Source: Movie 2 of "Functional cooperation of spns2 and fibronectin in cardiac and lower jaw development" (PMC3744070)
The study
The authors cross zebrafish carrying null or mutant alleles of fibronectin (fn, a cell adhesion and extracellular matrix protein) and spns2 (a transporter of the lipid mediator sphingosine-1-phosphate), and examine heart and lower jaw development in single and double mutants. In normal embryos, cardiac progenitors start on the left and right sides and move to the midline to form one heart tube.

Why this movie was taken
It shows the heart region of a living fn;spns2 double mutant at 28 hours post-fertilization, as a counterpart to a wild-type movie. Heart cells are most likely labelled red by the transgene Tg(cmlc2:mRFP), the line used to monitor the heart in this study; the dim red background shows the embryo outline. Single panel, probably a ventral view as in the paper's still images. 43 frames; frame interval and scale are not stated.

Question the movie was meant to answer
Where is the labelled cardiac tissue in this embryo, and what, if anything, does it do over time?

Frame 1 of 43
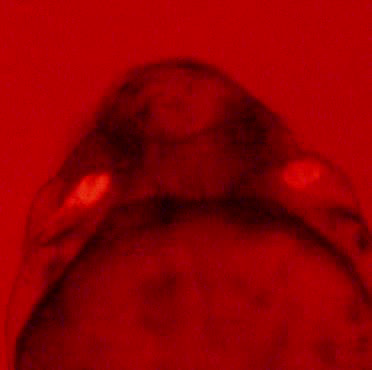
The embryo's heart muscle sits as two separate clusters, one on each flank between the head and the yolk, a condition called cardia bifida. The cmlc2:mRFP reporter, driven by a cardiac myosin light chain promoter, marks both clusters, so these cells have become cardiomyocytes even though they never united. The midline tissue between head and yolk, where a single tube should lie at 28 hours, shows no labelled muscle.

Normally, cardiac progenitors arise in the left and right lateral mesoderm and move as epithelial sheets to the midline, where they fuse. From other work, Spns2 exports sphingosine-1-phosphate, probably from the yolk syncytial layer, and that signal acts with fibronectin, the matrix the sheets contact, to support migration. This embryo lacks normal function of both, so the frame fits a failure of migration rather than of muscle differentiation, although it cannot show when movement stopped.

The two half-hearts differ in shape: one is drawn out obliquely along the yolk margin, the other compact and oval. That could reflect unequal morphogenesis, tilt, or different phases of contraction. The remaining question is whether each isolated cluster beats, and whether they keep a common rhythm without a muscle connection; a single frame cannot tell.

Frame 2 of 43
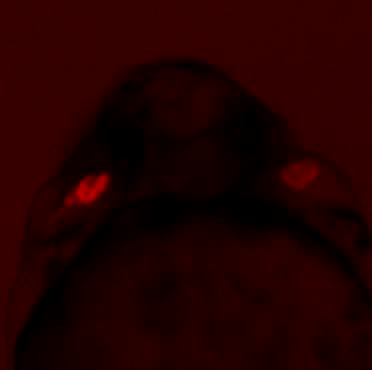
Each half-heart now looks like a wall of cardiomyocytes around a less labelled centre, rather than a solid clump. The cmlc2:mRFP signal forms a narrow loop in the drawn-out cluster and a fainter ring in the compact one. The whole field, including the empty surroundings, dimmed together, so this detail was probably hidden by the brighter background and did not form over this interval; the dimming is not a loss of reporter.

The likely reading is that each unfused cardiac sheet has folded around its own small cavity, perhaps lined by endocardium. In other embryos with cardia bifida, the separate primordia can likewise make chamber-like vesicles, so local folding does not require midline fusion. A cup seen edge-on could look similar, and no lumen or blood flow is directly visible.

Neither cluster moved toward the midline, where labelled muscle is still absent. Their outlines differ too little to establish a contraction.

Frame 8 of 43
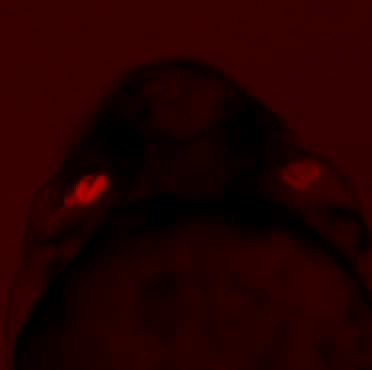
The two half-hearts stay on their own flanks, with no labelled muscle entering the midline, but the drawn-out one changes shape reversibly in place and is probably beating. Its cardiomyocyte body, short and broad at the start, lengthens by frame 4, becomes short and broad again in a single step at frame 5, then narrows and lengthens by frames 7 and 8, while the yolk margin and head outline hold still. A reversible change confined to the muscle fits contraction and relaxation better than migration, which would carry the cluster steadily in one direction.

If so, these cells have probably assembled working sarcomeres and excitable membranes without ever forming a single tube. The compact cluster changes less: its outline is blunter and its centre more filled when its partner is broad, then it opens into a cup with a tip toward the yolk. That may be a beat too, but the change is close to the limit of this blocky image. More repeats at a regular spacing are needed to call either movement a rhythm.

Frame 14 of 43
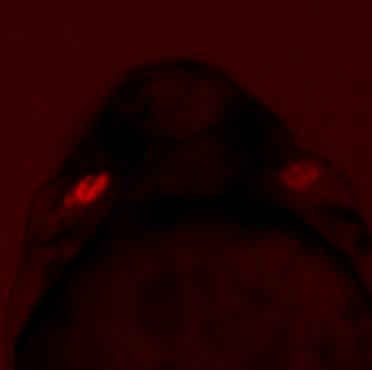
The drawn-out half-heart keeps beating in place, rounding twice more in this interval. Its cardiomyocyte body is short and broad at frame 9, long and narrow by frame 11, short and broad again at frame 13, and long once more at frame 14. The roundings at frames 5, 9 and 13 are evenly spaced, about four frames apart, and each shortens the body by roughly a tenth, while the head and yolk margin do not move. A regular, reversible shortening limited to the muscle is what rhythmic contraction should look like; migration or drift of the embryo would not reverse.

The compact half-heart also changes at about this spacing. It is blunter with a more filled centre near frames 9 to 10 and 13 to 14, and opens into a cup with a tip toward the yolk between them, so it probably beats as well. Its changes are small, and with the frame interval unknown the true rate of either muscle cannot be given. Neither cluster shifts toward the midline, so no migration is detectable over this span.

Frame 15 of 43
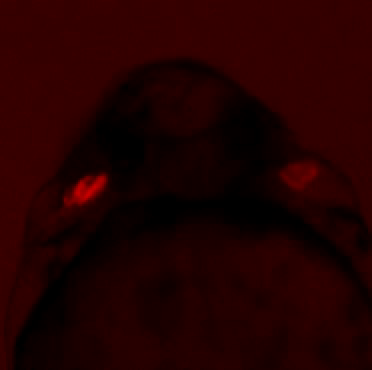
The drawn-out half-heart remains in the long, narrow phase of its beat. Its cardiomyocyte walls lie slightly closer together, so the less-labelled gap between them shrinks to a small pocket near the midline-facing end, and the muscle body merges more smoothly with its tail. The head and yolk margins hold still, so the whole embryo did not shift. A wall closing around a small cavity would look like this, but so would a slight tilt of the fold. Fine texture also changes in unlabelled tissue, so some of the difference may come from video compression.

The compact half-heart changes differently: its outline becomes more triangular and its centre looks slightly more open. The two muscles therefore seem to be in different phases, which would be plausible without a muscle bridge to carry excitation between them. One step cannot establish that; the timing of the two needs following over more beats. Neither cluster makes progress toward the midline.

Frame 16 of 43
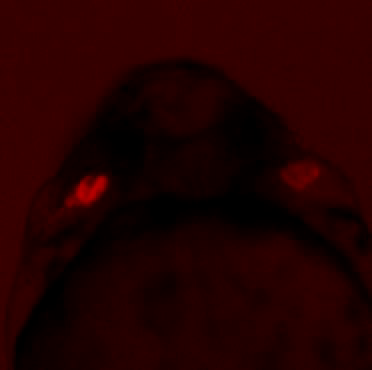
The drawn-out half-heart rounds again in place, three frames after its last rounding, continuing its beat. Its muscle body becomes shorter and rounder: the midline-facing end nearly holds its position while the shoulder on the flank side draws in, leaving the thin tail more distinct. The less-labelled gap now reads as a slightly wider notch between two cardiomyocyte walls, rather than closing further. The head and yolk margins stay fixed, so the motion belongs to the muscle.

Earlier roundings were four frames apart, so the beat probably lasts slightly less than four frames and is caught at a different moment each time. Which phase the rounding represents is unclear: cardiomyocytes shortening along the long axis would round the body, but so would relaxation that lets the walls spread.

The compact half-heart widens slightly and its centre looks less open, too small a change in one step to time against its partner.

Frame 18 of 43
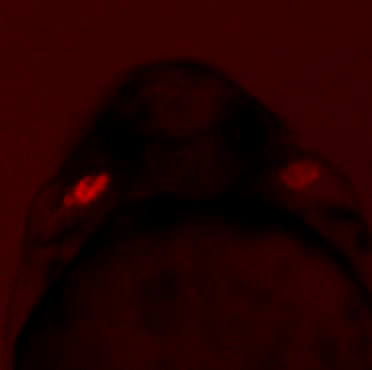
The drawn-out half-heart begins to reverse its rounding, as it has in each beat so far and as a migrating muscle would not. Its cardiomyocyte wall opens around a small less-labelled centre at first, then the body starts to narrow and lengthen along its oblique axis while the midline-facing end stays almost fixed. The broad, short shape has now come and gone repeatedly, at frames 5, 9, 13 and 16, with head and yolk margins steady each time, so rhythmic contraction is the best explanation.

The return is spread over at least two frames, whereas the rounding came in one, suggesting a fast phase and a slower one; the frames still do not show which is contraction. The small chamber may be emptying and refilling, but no blood is visible to confirm it.

The compact half-heart's centre looks more filled and its outline blunter, the same shape it had about four and eight frames earlier. This time its partner has already begun to lengthen, whereas at frames 5 and 9 the compact shape came while the partner was broad, so the two may not keep the same time. Neither muscle approaches the midline.

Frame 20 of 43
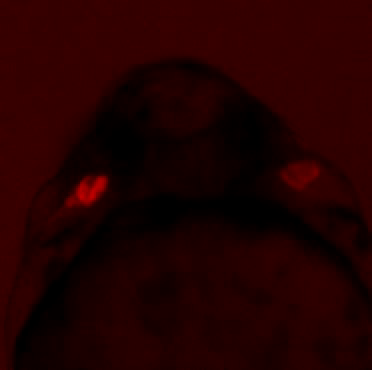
The drawn-out half-heart rounds up again, four frames after the last time, so its beat is now seen at frames 5, 9, 13, 16 and 20. Its cardiomyocyte body lengthens for one more frame, then becomes shorter and wider in a single step. The flank-side end draws in, and the less-labelled gap between its two walls opens into a clearer notch. The yolk margin stays put, and the midline-facing end hardly moves.

Each rounding has been abrupt, whereas the return takes about two frames or more. Cardiac muscle usually shortens faster than it relaxes, so rounding is probably the contraction phase, although the wider gap would also fit filling. The spacing averages just under four frames, but sparse sampling could alias a faster rhythm.

The compact half-heart opens into a wider cup as its partner rounds. In the first beats it was blunt and filled when its partner rounded, so its timing relative to the partner is changing, though each single change is small.

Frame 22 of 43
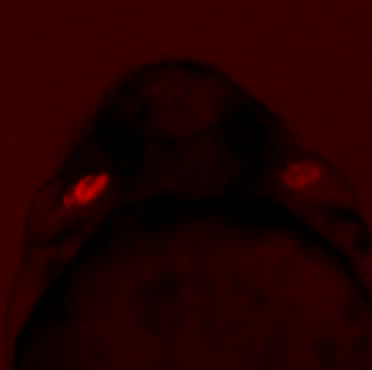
The drawn-out half-heart completes another cycle, returning gradually from its rounded shape to its long one. Its cardiomyocyte body changes only slightly in the first step. By the second it is narrower and stretched along the oblique axis, with the flank-side shoulder and tail moving outward and the less-labelled notch between its walls shrinking. The midline-facing end and yolk margin stay nearly fixed. A gradual return after an abrupt rounding has been the pattern in earlier beats.

The compact half-heart also changes: its triangular outline becomes a smaller, flatter oval as the tip toward the yolk draws in. It took this blunt form at about frames 5, 9, 13, 18 and now 22, so it beats too, with a spacing slightly over four frames, a little longer than its partner's. In the first beats the blunt form came with the partner's rounding; now it comes two frames later, when the partner is long. A steadily growing delay is what two muscles beating at different rates would show. Which form is contraction remains unclear on either side.

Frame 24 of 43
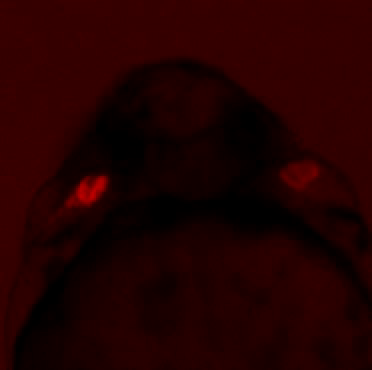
The drawn-out half-heart rounds up again on schedule, four frames after the last rounding and eight after the one before, so its regular heartbeat continues. Its cardiomyocyte wall stays long and narrow for one frame, then shortens and broadens in a single step. The flank-side shoulder draws in, exposing the thin tail, and the notch between the walls opens, while the yolk margin stays still.

The compact half-heart opens from a flattened oval into a wider triangle with its tip back toward the yolk, and most of this change comes one frame before its partner rounds. Enlargement suggests relaxation and filling there; the partner's opening notch would fit filling as well, but its shortening could equally be contraction in the opposite phase. At frames 5 and 9 the compact half-heart was blunt when its partner rounded, so the pairing of their shapes has reversed. With no labelled muscle bridging the midline, each side probably has its own pacemaker cells, running at slightly different rates.

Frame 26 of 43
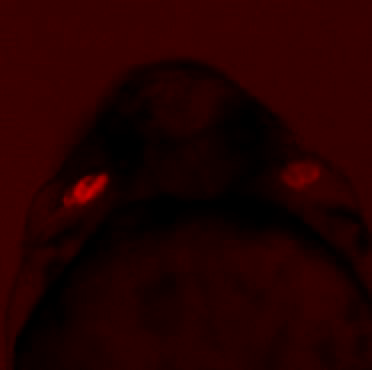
The drawn-out half-heart returns to its long shape once more, so its beat keeps a regular apparent rhythm. Its cardiomyocyte wall narrows over two frames as the flank-side shoulder and tail move outward. The notch between the walls shrinks to a small pocket, while the midline-facing end and yolk margin hold nearly still. A gradual return after an abrupt rounding would suit relaxation after contraction, but the shrinking gap would suit emptying, so the phase remains open.

The compact half-heart becomes blunt again, four frames after the last time: its tip toward the yolk is drawn in, its walls look thicker and brighter, and its less-labelled centre partly fills. This now coincides with its partner's long shape, whereas in the first beats it coincided with the rounded one. Its beat is therefore drifting relative to its partner's, as separate pacemakers would allow, and the two muscles only happen to reach their narrow forms together here.

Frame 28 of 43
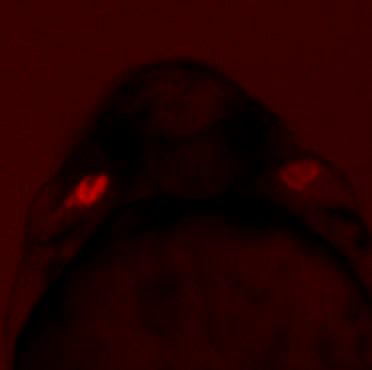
The drawn-out half-heart rounds up again four frames after the last rounding, so its rhythm is holding. The notch between its cardiomyocyte walls begins to widen in the first step, while the body is still long. In the second, the flank-side shoulder draws in and the body becomes broader and blunter, leaving a slimmer tail. The midline-facing end and yolk margin barely move.

This rounding is caught slightly earlier in its course than the previous ones, because the beat is a little shorter than four frames and each cycle is sampled at a slightly different moment. The body length still drops almost entirely in one step, so rounding remains the faster phase and the return the slower one.

The compact half-heart again widens into a triangle with a tip toward the yolk as its partner rounds. That repeats the pairing of the last beat or two, but it is the reverse of the first beats, when the compact half-heart was blunt as its partner rounded. A slow drift between two rhythms changes little from one beat to the next, so this brief match is not evidence of coordination.

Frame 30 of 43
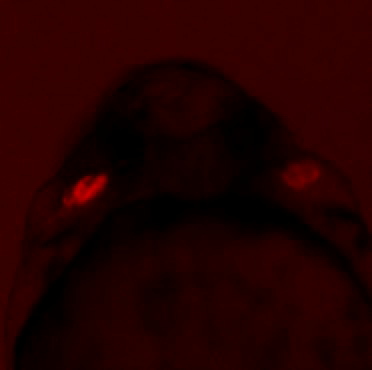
The drawn-out half-heart again returns from rounded to long, so the beat continues at the same apparent rhythm. Its cardiomyocyte body narrows slightly in the first step and more in the second. The notch between the walls closes to a thin slit and the flank-side end moves outward, thickening the base of the tail, while the midline-facing end and yolk margin hold nearly still.

The compact half-heart shrinks over the same two steps: its midline-facing corner draws in, its tip toward the yolk becomes blunter, and its less-labelled centre breaks into smaller pockets. The two cavities thus look narrowest at nearly the same time, as they did four frames ago. Because the timing between the sides has been shifting through the movie, this alignment is probably a passing coincidence of two rhythms and cannot be used to decide which phase is filling. Wall folding or tilt could also close the gaps, and no blood is visible to settle it.

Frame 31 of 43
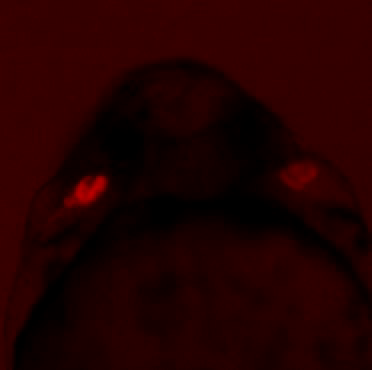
The drawn-out half-heart starts its next rounding about one frame ahead of the four-frame schedule. Its cardiomyocyte body becomes somewhat shorter and broader, the two walls spread apart at the midline-facing end, and the slit between them reopens into a notch. The flank-side tail becomes more distinct, while the yolk margin stays still. At this stage of the last cycle the notch was widening but the body was still long, so the beat is slightly shorter than four frames and the sampling catches each rounding a little later in its course.

The compact half-heart changes in the same step: its midline-facing corner extends and its oval becomes more triangular, with a clearer tip toward the yolk. It opened at just this point, four and eight frames ago, so unlike its partner it is not early. The left and right muscles are therefore losing step with each other rather than speeding up together. The reopening notch fits filling, but contraction remains possible.

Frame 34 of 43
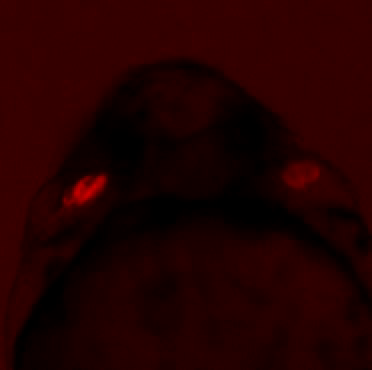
The drawn-out half-heart finishes another cycle and is back in its long shape four frames after the last time, so the apparent rhythm holds. Its cardiomyocyte body finishes rounding in the first step with the notch open, then elongates over two steps. The notch narrows to a slit and the base of the tail thickens toward the flank, while the midline-facing end and yolk margin stay nearly fixed. The long shapes, caught at frames 11, 15, 19, 22, 26, 30 and 34, are mostly four frames apart with one three-frame gap, which fits a steady beat of just under four frames.

The compact half-heart keeps its triangular shape while its partner is broad, then becomes a blunter oval as its midline-facing corner draws in and its centre partly fills. Both chambers again appear to narrow together, but the compact one is still changing when its partner is fully long, so it is now slightly late. Eight beats ago it was blunt when its partner was rounded. The match here is a stage in a slow drift rather than shared timing.

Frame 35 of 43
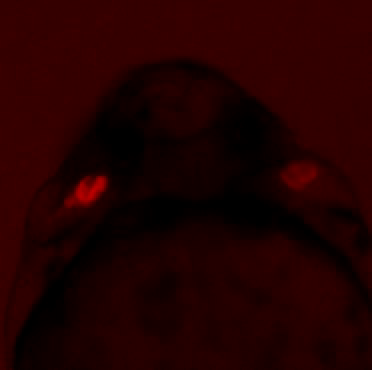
The drawn-out half-heart rounds up again in a single step. Its cardiomyocyte body shortens and broadens, the slit between its walls opens into a clear notch, and the flank-side shoulder draws in to leave a distinct tail, while the yolk margin holds still. Rounding has now followed directly after the long shape in two successive cycles, where earlier the long shape lasted another frame. A beat of just under four frames, drifting slowly against the sampling, produces this without any change in heart rate or in the length of each phase.

The compact half-heart is only beginning to reopen. Its midline-facing side extends slightly and its outline becomes a little more triangular, but it is still close to the blunt form it reached one frame ago. At the roundings of frames 24 and 28 it was already a wide triangle with a tip toward the yolk. It therefore falls further behind its partner, which argues against a shared signal setting both rhythms and fits two pacemakers of unequal rate.

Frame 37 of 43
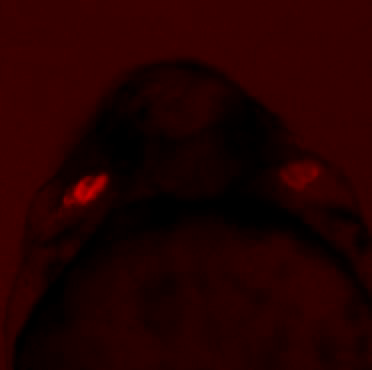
The drawn-out half-heart begins its usual return from rounded to long, again only after staying broad for an extra frame, so the pattern of the last cycle repeats. Its cardiomyocyte body barely changes at first, with the notch between its walls reading as a slightly deeper U. It then starts to narrow and stretch along its oblique axis as the flank-side shoulder moves outward and the notch tightens, while the midline-facing end and yolk margin hold nearly still.

The compact half-heart does not shrink with it. Its outline stays triangular and ends slightly wider, with its flank-side corner extended and a clearer tip toward the yolk. It is therefore still open as its partner begins to narrow. Four to ten frames ago the two narrowed almost together, and at the start of the movie the compact one narrowed while its partner was broad, so this delay is part of a steady slip between the sides. Separate pacemakers at unequal rates explain it better than a fixed delay in a shared signal.

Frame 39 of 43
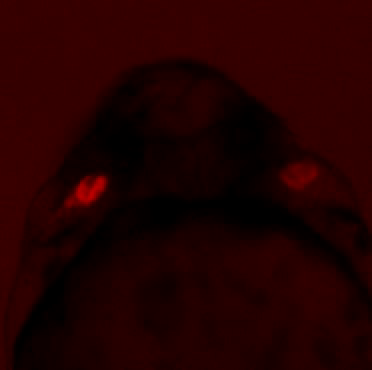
The drawn-out half-heart completes its return and rounds up again four frames after the last time, so its apparent beat continues. Its cardiomyocyte body first reaches its longest, narrowest form, with the notch tightened to a slit. In the next step it shortens and broadens, the notch reopens into a U and the flank-side shoulder draws in, while the yolk margin holds still. Nine cycles from frame 5 to frame 39 average just under four frames, and a steady beat drifting against the sampling explains the occasional three-frame gap.

The compact half-heart becomes a blunter oval while its partner is longest and is still blunt, with thick bright walls, as the partner rounds. That is the pairing seen at frames 5 and 9, and the reverse of frames 24 and 28, when it was wide open as the partner rounded. Over nine beats of the drawn-out muscle the compact one has completed only about eight. The two do not share a rhythm, so they are most simply driven by separate pacemakers.

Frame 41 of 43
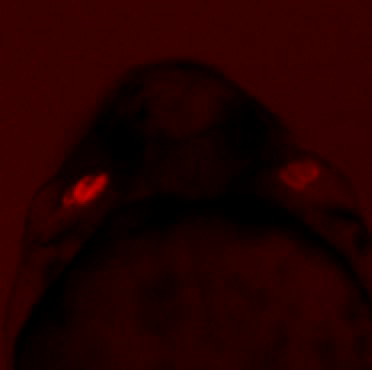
The drawn-out half-heart again stays broad for one extra frame and then starts its return, closely repeating the previous two cycles, so its rhythm is steady. Its cardiomyocyte body holds its rounded form while the notch between the walls deepens slightly. It then narrows and stretches as the flank-side shoulder and tail base move outward, while the midline-facing end and yolk margin hold still.

The compact half-heart again does not shrink with it. Its outline stays triangular, the flank-side corner extends a little, and the tip toward the yolk sharpens. The same mismatch appeared four frames ago, but it is larger now: the drawn-out muscle is already fully long while its partner is still open. A growing offset means unequal rates rather than a fixed delay, which a lagging shared signal or a different order of wall movement within each chamber would give. The midline stays free of labelled muscle.

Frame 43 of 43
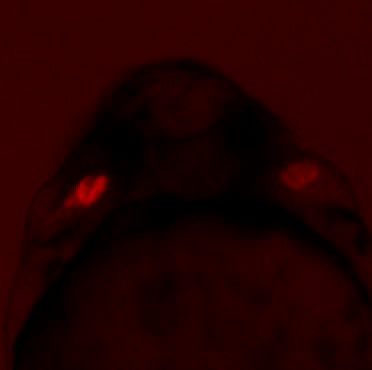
The drawn-out half-heart rounds up once more, four frames after its last rounding, so its beat holds to the end of the movie. Its cardiomyocyte body is still long at first, with the midline-facing end slightly thicker. It then shortens as the flank-side shoulder draws in, leaving a slender tail, and the notch opens into a deep U while the yolk margin stays still. Ten cycles from frame 5 to frame 43 average 3.8 frames, although the true rate could be faster if sampling aliases it.

The compact half-heart loses its sharp tip toward the yolk and becomes a blunter oval as its partner rounds, the same pairing as at frame 5. It has reached this form about every 4.2 frames, so it has completed nine beats to its partner's ten. The same frames sample both muscles, so unequal apparent rates mean unequal real rates, and separate pacemakers are the simplest cause.

Both clusters remain on their flanks, with no labelled muscle at the midline. In this double mutant, the failure of fusion has therefore not prevented muscle differentiation or rhythmic beating on either side, but it has left the two sides without a common rhythm. Whether rounding is filling or contraction, and whether either chamber pumps blood, remains unresolved.

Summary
At 28 hours post-fertilization, this fn;spns2 double mutant has two half-hearts, one on each flank between head and yolk, instead of one midline tube. Both express cmlc2:mRFP, so their cells became cardiomyocytes without uniting. From other work, fibronectin matrix and sphingosine-1-phosphate exported by Spns2 in the yolk syncytial layer support migration of the cardiac sheets to the midline (PMC3724881); their loss probably explains the separation, though migration itself preceded this movie.

From frame 2, each half-heart looks like a muscle wall around a less-labelled centre, probably a small cavity. Neither moved toward the midline through frame 43. The drawn-out half-heart beats throughout: its body shortens by about a tenth and rounds, then lengthens again, while the yolk and head margins hold still. It is rounded at frames 5, 9, 13, 16, 20, 24, 28, 32, 35, 39 and 43, a beat of 3.8 frames. The compact half-heart beats more weakly, turning blunt and reopening about every 4.2 frames. The two sides therefore slip past each other by about one whole beat during the movie: the compact side is blunt when its partner rounds near frames 5 and 9, open when it rounds at frames 20 to 28, and blunt again when it rounds at frames 39 and 43. Which phase is contraction remains unresolved, and the real rates are unknown.

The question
The movie answers the location clearly: labelled cardiac tissue lies in two separate lateral clusters, with none visible at the midline, in every frame from 1 to 43. In the wild-type counterpart movie a single heart lies at the midline and cycles about every 3.7 frames. The movie also answers the activity: both mutant clusters change shape rhythmically in place, most likely beating, clearly in the drawn-out one and by smaller but regular changes in the compact one. They do so at different rates. The movie does not show when migration failed, whether blood is pumped, or the true rates, and without single mutants it cannot assign the defect to either gene.

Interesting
First, the half-hearts do not share a rhythm: ten beats on one side pass in the time of about nine on the other. Because the same frames sample both, this holds even if the true rates are aliased, although aliasing could change which side is faster. Separate pacemakers, one per half-heart, are the simplest cause, and a single signal driving both one beat for one is ruled out here. I have high confidence in the unequal rates and moderate confidence in the cause. Fast calcium imaging of both sides, followed by ablating or pacing one, would test this.

Second, the drawn-out half-heart moves about twice as far at its flank-side shoulder as at its midline-facing end. That end may be partly anchored, or the wall may contract unevenly. Pooling all beats, it rounds within a small part of the cycle and lengthens more slowly. This would suit rounding as contraction, while the notch that opens as it rounds would suit filling. I am moderately confident in the movement but not the cause. High-speed light-sheet imaging and laser cuts at each end could separate these.

Third, the half-hearts differ in shape, reporter brightness and rate. They may differ in cell number or in atrial, ventricular or pacemaker composition, but depth or tilt could produce the same difference in shape and brightness. I am confident of the difference here, not its meaning. Chamber-specific myosin staining, cell counts and several embryos would show whether it is consistent.

